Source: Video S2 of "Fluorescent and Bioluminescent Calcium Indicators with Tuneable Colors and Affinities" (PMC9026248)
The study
The authors make rhodamine-based calcium dyes (MaPCa) that attach to HaloTag proteins, so they can be placed in a chosen cell compartment, and test them in cultured cells and neurons.

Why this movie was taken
It tests a low-affinity dye in the endoplasmic reticulum (ER), where resting calcium is high. Primary rat hippocampal neurons express HaloTag in the ER and were labelled with 1 µM MaPCa-656low AM for 2 h, then imaged without washing. The dye is far-red and brighter when it binds calcium. One panel; the colours appear to be an intensity scale (black-red-yellow-white, dim to bright). In the matching figure the cells also express cytosolic GCaMP6f, which does not appear to be shown here. Caffeine, which acts on the ER calcium channel RyR2, is added (20 mM final), at about 7 s according to the figure legend. The printed clock runs from 0.00 to 29.75, apparently seconds, 120 frames about 0.25 s apart. The scale bar is probably 50 µm, as in the figure.

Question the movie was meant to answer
Does the ER dye signal change after caffeine is added, and if so how, when and in which cells?

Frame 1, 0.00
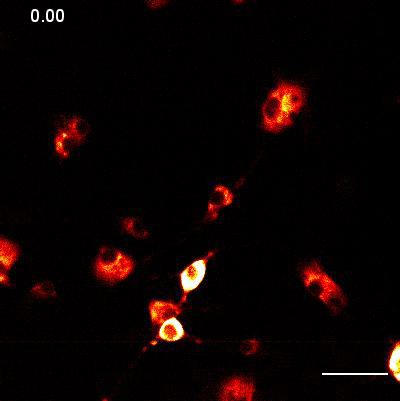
These hippocampal neurons keep a calcium store in the ER, a continuous membrane network that fills the cell body and runs into the neurites. SERCA pumps load it from the cytosol, and RyR2 channels release it, normally when cytosolic calcium rises. Caffeine makes RyR2 open at resting cytosolic calcium, so if the stores are loaded, release should outpace pumping and the HaloTag-bound dye, which loses calcium as the lumen empties, should dim. A low-affinity dye suits this job because resting ER calcium, typically hundreds of micromolar in other work, would saturate a tight binder.

At clock 0.00 caffeine has not been added, and the cells are presumably at rest with filled stores. The dye fills the cytoplasm around darker nuclei, as expected for somatic ER, and continues faintly into the processes of the two brightest neurons. The weaker signal over their nuclei is probably ER from above or below the focal plane. Those two somata, and one at the edge of the field, far outshine the rest, but one frame cannot separate more calcium from more HaloTag or dye; each cell must be judged against its own baseline. Their cytoplasm sits at the top of the display scale, so a small early drop there could go unseen.

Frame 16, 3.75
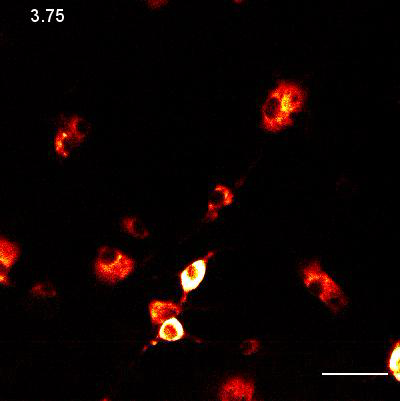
The stores hold steady. From clock 0.00 to 3.75, still before caffeine, no soma or neurite shows a lasting change in MaPCa-656low signal beyond frame-to-frame noise, in either the dimmer neurons or the brightest pair. A full store is not a static one: in other work ER calcium leaks out continuously and SERCA pumps it back, so a flat signal probably means the two are in balance. No neuron shows a spontaneous release large enough to dim its ER; small or local releases could be lost in the noise, and the saturated cytoplasm of the brightest cells could hide modest changes.

This stretch gives each cell its own baseline. Because the signal neither fades noticeably nor shifts with focus, bleaching and drift are slight over these seconds, so a quick drop after caffeine would be hard to blame on them.

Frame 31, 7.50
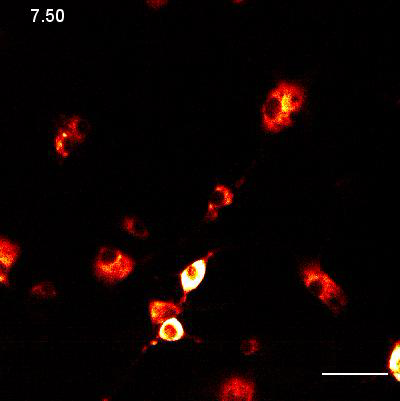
The stores are still full at clock 7.50, about half a second after the nominal caffeine addition. No soma or neurite has changed its MaPCa-656low signal by more than frame-to-frame flicker, though the saturated cytoplasm of the brightest neurons could still hide a small drop.

This does not yet mean that the neurons lack a caffeine response. Caffeine crosses membranes readily, but it must first mix through the bath to reach the cells, and that is probably the slowest step. Once RyR2 opens, the lumen must still lose enough free calcium to unload a low-affinity dye, and in other work ER proteins such as calreticulin buffer that fall by giving up bound calcium. The frames cannot separate these delays, or show exactly when caffeine arrived. The cells also hold their position and focus, so the addition has not yet disturbed them mechanically, and the baseline now spans the whole pre-response period.

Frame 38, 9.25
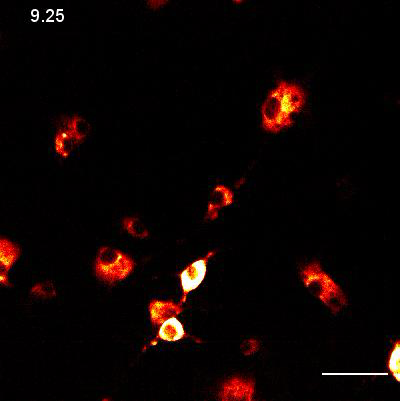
The ER stores still look full at clock 9.25, about two seconds after the nominal caffeine addition. No soma or neurite shows a sustained fall in MaPCa-656low signal. If RyR2 has begun to open, net release is still too small for this dye to report, probably because too little caffeine has reached the cells.

What does change is in the opposite direction. After a slight dip of up to about 3% around 8.50, every neuron brightens at 9.25, by roughly 3 to 12% in the somata and 10 to 18% in the thin processes of the bright pair. Calcium release would dim the ER, and extra SERCA loading of every store within a quarter of a second is unlikely. Nuclear outlines and fine cytoplasmic detail sharpen in several cells in the same frame, including the large neuron left of the bright pair and the paired-looking cells, so the added fluid has probably shifted the cells slightly relative to the focal plane. Changes of about a tenth therefore need caution from here on; a real calcium loss should be larger, involve the whole ER of a cell and persist.

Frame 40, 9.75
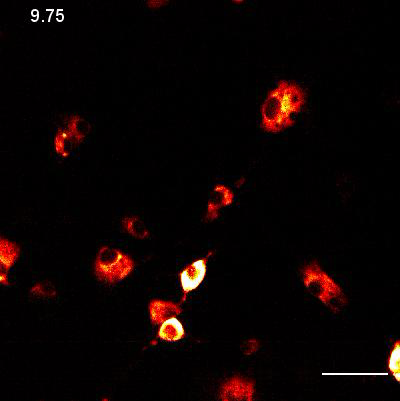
The ER starts to lose calcium about 2.5 seconds after the nominal caffeine addition, and the thin processes show it first. At 9.50 the processes of the bright pair are already at about 55 to 90% of their baseline MaPCa-656low signal, while the lower bright soma and the unsaturated soma touching it are still at baseline. By 9.75 the lower neuron's beaded neurite and opposite process have fallen to less than half, and the somata follow: the touching soma and the spotted neuron far from the pair lose about 14%, the lower bright neuron about 9%. The upper bright soma stays mostly saturated, but its dimmer, nuclear region falls too. The elongated, ring-shaped and paired-looking cells have so far mostly lost the brief brightening of 9.25.

A fall in many separate cells fits caffeine reaching the field and RyR2 release outpacing SERCA. Saturation alone does not explain the neurites' lead, because the touching soma is not saturated. Caffeine probably acts sooner in thin processes, which have much surface for their volume and little ER lumen to empty. The focal shift at 9.25 could exaggerate this lead, so persistence will be the test.

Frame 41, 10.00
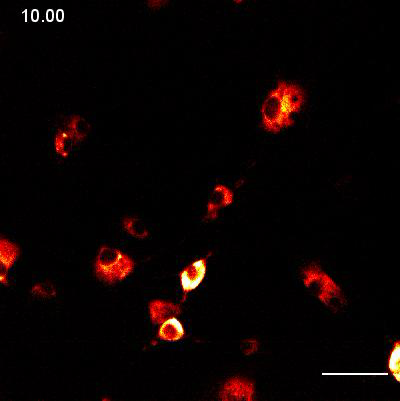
The ER stores keep losing calcium: the dimming that began by 9.75 persists and deepens at 10.00 instead of rebounding like flicker. In the lower bright neuron, more of the somatic rim falls below saturation. The soma touching it, now at about 60% of its baseline MaPCa-656low signal, and the elongated neuron to the right, at about 80%, lose signal across their cytoplasm. The upper bright neuron's soma can now be judged better, because the cytoplasm bordering its nucleus has dropped below the display ceiling. Its outer cytoplasm remains saturated, as does most of the neuron at the field's edge.

Cell outlines stay in place, and the sharper detail that appeared at 9.25 is kept while the signal falls, so RyR2 release outrunning SERCA is the likeliest cause. The bright part left on one side of the lower neuron's rim probably marks denser ER or dye, not a release wave. The ring-shaped neuron above the pair and the paired-looking cells higher in the field have lost only about 8 to 9%, perhaps reflecting weaker RyR2 release or later caffeine arrival.

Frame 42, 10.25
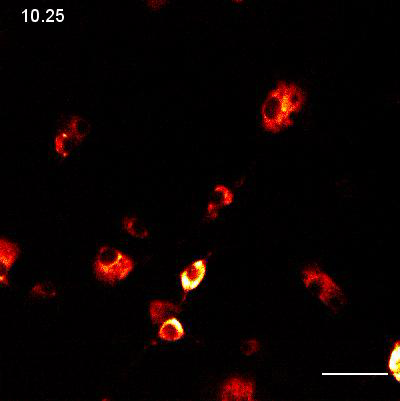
The ER keeps emptying, and more of the field now takes part. For a third step in a row the MaPCa-656low signal falls without rebound. In the upper bright neuron, much of the somatic rim drops below the display ceiling, so its somatic ER is clearly losing calcium too. The lower bright neuron keeps only an arc of near-saturated cytoplasm, and the soma touching it and the elongated neuron to the right dim further. The paired-looking cells higher up have now lost nearly a fifth of their signal, so they do respond, but more weakly or more slowly. The large neuron left of the bright pair changes least, staying within a few percent of its baseline.

The graded fall suggests that RyR2 release exceeds SERCA uptake over many frames, probably as luminal buffers give up calcium and released calcium helps keep RyR2 open. The signal over the lower neuron's nucleus dims with its rim, which fits out-of-focus ER emptying too. Outlines hold, making a focal shift less likely.

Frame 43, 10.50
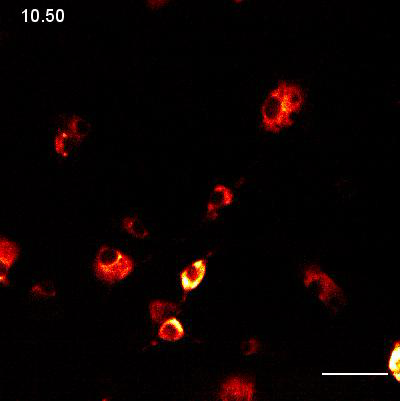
The ER stores are still draining, with no sign yet that SERCA has caught up. MaPCa-656low signal falls again from 10.25 to 10.50. In the upper bright neuron, saturated cytoplasm shrinks mostly toward the two ends of the soma, and the lower bright neuron keeps a narrower bright arc. The elongated neuron to their right fades most clearly among the dimmer cells, to about half its baseline, and the paired-looking cells higher up also dim. The large neuron left of the bright pair is now about 7% below its baseline, more than its frame-to-frame noise, so it may be releasing a little calcium, although the focal shift at 9.25 could account for a change this small.

The regions that stay bright longest were probably the brightest to begin with, because ER or dye is denser there; they need not hold calcium longer. Since the ER lumen is continuous, calcium can also diffuse toward open RyR2 channels, which would help each soma empty as a whole. Released calcium should stimulate SERCA, but much is probably buffered, taken into mitochondria or pumped out of the cell, so reuptake cannot match the loss.

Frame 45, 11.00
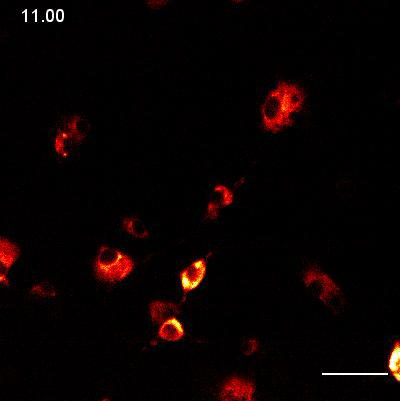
The ER stores are still losing calcium, but the steps from 10.50 to 11.00 are smaller than the first ones. In the upper bright neuron, almost all of the somatic rim is now below the display ceiling, with only small patches near its two ends still close to it. The lower bright neuron's remaining arc dims, the soma touching it sits near 31% of its baseline MaPCa-656low signal, and the elongated neuron to the right falls below 40%. The neuron at the field's edge also begins to show unsaturated cytoplasm, so it probably responds too, its loss hidden until now.

Slowing would fit a lumen with less calcium left to drive flux through RyR2 while SERCA keeps pumping, but a nonlinear display cannot prove it. The remaining signal need not be stored calcium, since calcium-free dye may still fluoresce. The large neuron left of the pair holds its small loss at about 9%, more in its core than at its margin. That is far less than its neighbours lose; weaker RyR2 release, stronger uptake or, in part, the focal shift could explain it.

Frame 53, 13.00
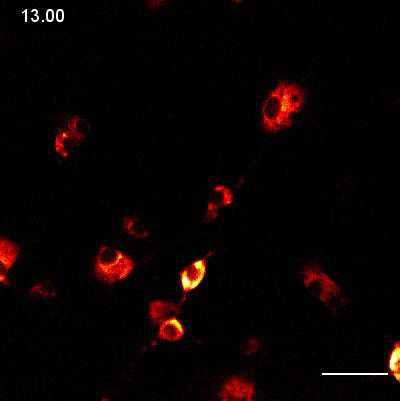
The ER stores reach their lowest level, and in several neurons SERCA is already gaining on RyR2. MaPCa-656low signal bottoms at about 11.25 to 11.50 in the touching soma (31% of its baseline), the elongated neuron (36%), the upper bright neuron (about half) and the paired-looking cells (two thirds). By 13.00 these cells have climbed to about 41, 46, 60 and 73%. The lower bright neuron lags, staying near 42%, and the neuron at the field's edge keeps emptying until about 12.50. The ring-shaped neuron and the large neuron left of the pair stay nearly flat at their reduced levels.

The turn comes within about two seconds of the fall, so net release is brief. With no visible washout, RyR2 opening has probably declined, as in other work when stores empty, while raised cytosolic calcium drives SERCA; caffeine diluting from a high local dose could also help. Nearby cells turn at different times, which suggests each cell's own balance of release and pumping matters as well as caffeine delivery. Sharpness does not change as the signal turns, which argues against a focal cause.

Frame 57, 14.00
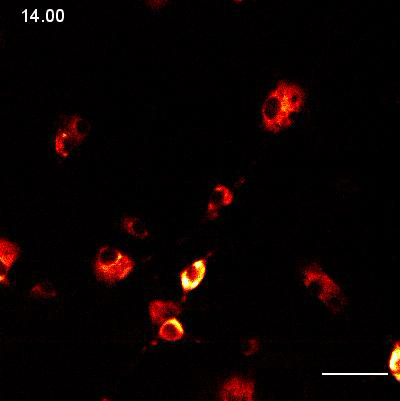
The lower bright neuron now joins the refilling, so both cells of the bright pair are regaining ER calcium. Between 13.00 and 14.00 its MaPCa-656low signal rises from about 42 to 48% of baseline and its arc of strong signal widens along the rim, while the upper neuron reaches about two thirds. The dimmer cells also gain: the touching soma climbs from about 41 to 52%, the elongated neuron from 46 to 54%, and the paired-looking cells by a few percent. The pair's processes begin to rise but remain below half of their baseline. The neuron at the field's edge and the large neuron left of the pair stay nearly flat.

Recovery is therefore widespread but not uniform. SERCA uptake now exceeds RyR2 release in most responding cells. Raised cytosolic calcium would drive the pumps, while a depleted lumen would make RyR2 open less; caffeine diluting from an initially high local dose could also help. The touching soma, which fell furthest, is among the fastest to gain, as expected if emptier stores take up calcium against a smaller gradient.

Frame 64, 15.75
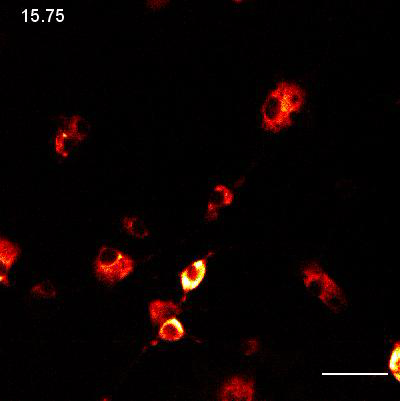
The responding neurons continue to refill their ER, in somata and neurites alike. From 14.00 to 15.75 MaPCa-656low signal rises gradually in the bright pair, from about 48 to 61% of baseline in the lower soma and 66 to 73% in the upper one: saturated cytoplasm spreads through the lower end of the upper neuron, and the lower neuron's arc strengthens and lengthens. Their processes become easier to see, including the lower neuron's beaded neurite and its opposite process, which regain more than half of their baseline. The touching soma and the elongated neuron rise in step, both to a little over 60%, and the paired-looking cells gain a few percent more.

The rise is much slower than the fall, as expected if SERCA, which moves ions one cycle at a time, is reversing a loss through open RyR2 channels. Net uptake requires less release, probably because the depleted lumen, channel inactivation or diluting caffeine limits RyR2 opening.

The large neuron left of the pair, which lost little, shows no rise. Nuclear outlines and fine detail keep the sharpness they gained at 9.25, so a return of focus does not explain the recovery.

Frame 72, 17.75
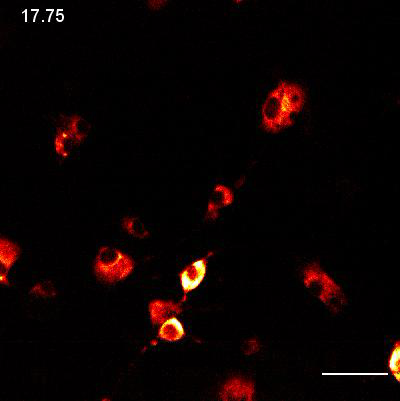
Refilling continues across most of the field and is still gradual. From 15.75 to 17.75 saturated cytoplasm spreads along both sides of the upper neuron's soma, and the lower neuron's arc of strong MaPCa-656low signal extends farther around its rim as that soma reaches about 70% of baseline. The touching soma and the elongated neuron reach the same level, and the paired-looking cells pass 80%. The neuron at the field's edge also regains some near-saturated cytoplasm, so this late-emptying cell has now turned clearly from loss to net uptake.

The rise builds over many frames without the stepwise onset of the fall, which fits SERCA slowly outpacing a reduced RyR2 leak. The pair's processes brighten with their somata, to about two thirds of baseline, so neurites refill at much the same pace, either by their own SERCA or by calcium spreading through the shared lumen.

The large neuron left of the pair stays level about 10% below its baseline. Recovery therefore remains uneven, perhaps because cells differ in SERCA activity, RyR2 leak or available cytosolic calcium.

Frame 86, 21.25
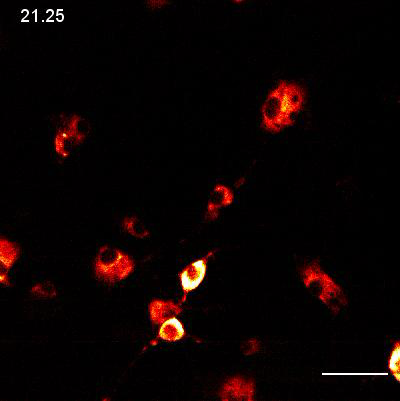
The neurons continue to refill their ER. From 17.75 to 21.25 saturated cytoplasm spreads through much of the upper neuron's soma, and the lower neuron's strong MaPCa-656low signal extends farther around its rim as the soma reaches about 80% of baseline. The processes keep pace: the upper neuron's outer process can be traced farther, and the lower neuron's beaded neurite strengthens near the soma. The touching soma and the elongated neuron also reach about 80%, the ring-shaped and paired-looking cells about 85 to 90%, and the neuron at the field's edge gains a few percent.

SERCA uptake therefore probably still exceeds RyR2 release, drawing on released cytosolic calcium and perhaps on store-operated entry, which this dye cannot show; in carp retinal neurons, caffeine-emptied stores needed external calcium to refill (PMC4053414). Continued labelling by unwashed dye is an unlikely cause, since the baseline was flat. With much of the upper soma back at the display ceiling, its exact level cannot be judged.

The large neuron left of the pair still gains almost nothing, so recovery remains uneven.

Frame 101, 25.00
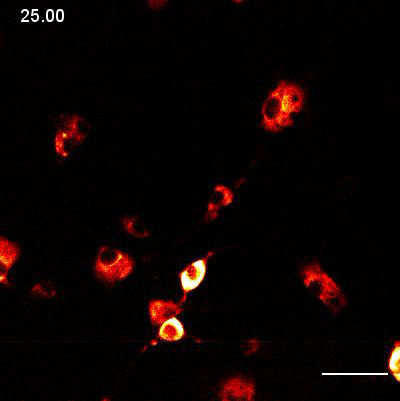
The ER is still refilling, though the gain per second is now smaller. From 21.25 to 25.00 more of the upper neuron's somatic cytoplasm returns to the display ceiling, and strong MaPCa-656low signal thickens around more of the lower neuron's rim. The lower bright neuron and the touching soma rise from about 81 to 86 or 87% of baseline, the elongated neuron from about 78 to 83%, and the neuron at the field's edge to about 90%. The processes of the pair gain at most a little. Slowing gains fit a lumen whose rising calcium opposes the pump and feeds a larger leak.

No neuron dims again in this interval. In other work, a refilled lumen makes RyR2 more sensitive, so refilling under sustained caffeine could trigger a second release. Its absence would fit inactivated channels, caffeine falling at the cells, or stores still too low; the movie cannot tell these apart.

The large neuron left of the pair and the neuron at the lower field edge barely change. Sharpness stays constant, so focal drift is an unlikely source of the gains elsewhere.

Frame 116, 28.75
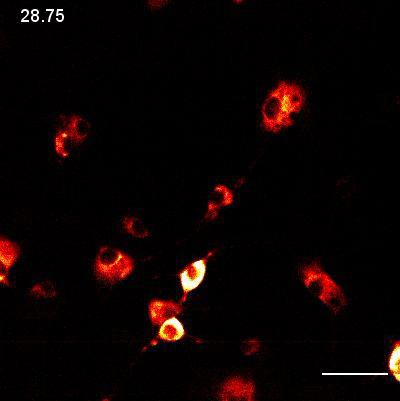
The ER approaches a steady level, with slow refilling still under way. From 25.00 to 28.75 saturated cytoplasm spreads a little farther around the lower neuron's rim, the touching soma and the elongated neuron gain about 3 to 4% of baseline, and the neuron at the field's edge also regains some; the upper soma gains about 2%, with much of it at the display ceiling. The pair's processes hold or slightly extend their recovery. SERCA uptake probably only slightly exceeds RyR2 release as the lumen fills and its calcium gradient opposes further pumping.

The responding somata now stand at roughly 85 to 92% of their baseline MaPCa-656low signal. No second release appears.

Caffeine was therefore followed, after about 2.5 seconds, by a fall in ER signal in every clearly visible neuron, from about 70% in the touching soma to only about 10% in the large neuron left of the pair, then by slower recovery that is nearly absent in that neuron. The recovery argues against bleaching or dye loss as the cause of the fall. Without a vehicle control or the cytosolic GCaMP6f signal, RyR2 release remains the likeliest explanation rather than a proven one.

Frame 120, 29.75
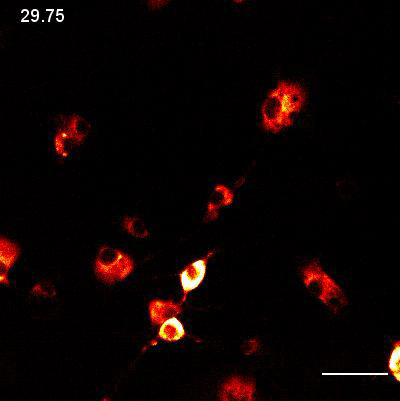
The ER stores show no clear net change over this last second. From 28.75 to 29.75 the lower bright neuron's rim gains at most a trace of saturated cytoplasm, no more than neighbouring frames differ, and the pair's processes, the neuron at the field's edge and the dimmer neurons hold their MaPCa-656low signal within flicker. One second is too short to tell balance from slow refilling: over the preceding seconds the responding cells were still gaining roughly half to one percent of baseline per second, so SERCA uptake probably still edges ahead of RyR2 release and leak. The saturated parts of the upper soma cannot show such a gain, but its unsaturated cytoplasm is still below its starting level, so its store is probably not quite full either.

Most responding cells end the movie with much of their lost signal restored, so their SERCA pumps probably still work and their ER membranes remain intact. Whether caffeine is still holding some RyR2 channels open is unknown: washing it out, or blocking SERCA to expose the remaining leak, would help to tell.

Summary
These neurons store calcium in a continuous ER network, where SERCA uptake balances leak and RyR2 release. MaPCa-656low signal stayed flat until about 9.00, consistent with balanced stores. At 9.25 every cell brightened briefly, by about 3 to 18%, as fine detail sharpened and then stayed sharper, probably a small focal shift from the added fluid. The fall followed: by 9.50 in thin processes and by about 9.75 to 10.00 in most somata, roughly 2.5 to 3 s after nominal caffeine addition. It was half complete within about half a second in most somata. The likeliest cause is caffeine-opened RyR2 releasing calcium faster than SERCA could return it.

Most cells reached their lowest signal at about 11.00 to 11.50: about 31% of baseline in the touching soma, 36% in the elongated neuron, 67% in the paired-looking cells and 51% in the partly saturated upper bright soma. The lower bright neuron bottomed near 42% at about 12.25 and the neuron at the field's edge near 77% at 12.50. Recovery began almost at once in several cells and by about 14.00 in the other clear responders, with a time constant of about 6 s in the bright pair, touching soma and elongated neuron, as expected if SERCA uptake came to exceed a reduced release. These cells ended at about 86 to 92% of baseline; none had fully recovered.

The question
Yes, the signal changes: it falls after caffeine, then slowly recovers. Frames 9.25 to 11.00 show the fall, 11.00 to 11.50 the low level, and 17.75 and 29.75 the recovery. The bright pair and its processes, touching soma, elongated neuron and paired-looking cells respond clearly; the ring-shaped neuron above the pair responds less strongly, and the neuron at the field's edge later and, partly saturated, apparently less. The large neuron left of the pair loses only about 10% and hardly recovers.

The movie answers whether, when and in which cells clearly, except where saturation or weak signal limits it. Focus does not explain the main response, because sharpness stays constant while signal falls and returns, but it could account for changes of about a tenth, including part of the final shortfall. The movie answers why only partly: without a vehicle control, RyR block or the GCaMP6f signal, calcium release is inferred, the RyR type is not identified (in CA1 pyramidal cells RyR3 is reported as more abundant than RyR2, PMC7304577), and dimming cannot be converted into calcium concentration.

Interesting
The large neuron left of the pair keeps about 90% of its signal while the touching soma loses about 70%. It may have less RyR2, stronger SERCA or a dye closer to saturation, or be a different cell type. Its sparing also argues against a direct effect of caffeine on the dye, which should dim every cell alike. I am confident of the difference, not its cause. RyR2 and cell-type staining after imaging, with ionomycin calibration of each cell, would test it.

Stores largely refill within about 20 s with no visible washout, and net uptake starts within about two seconds of the fall. RyR2 may close as the lumen empties, or local caffeine may dilute. The recovery is clear; its mechanism is uncertain. Constant caffeine perfusion with a tracer dye, with and without SERCA block or external calcium, would separate these.

Thin neurites of the bright pair dim about 0.2 to 0.5 s before the somata, including the unsaturated touching soma, and later brighten at a similar pace. Caffeine may act sooner in thin processes; in cultured hippocampal neurons cytosolic calcium also rose slightly earlier in dendrites than in the cell centre, though by only tens of milliseconds (PMC9795003). I am moderately sure of the lead, since the focal shift just before it affects thin processes most. Local caffeine puffs onto a neurite, imaged faster and unsaturated, would test whether neurite ER releases calcium itself.

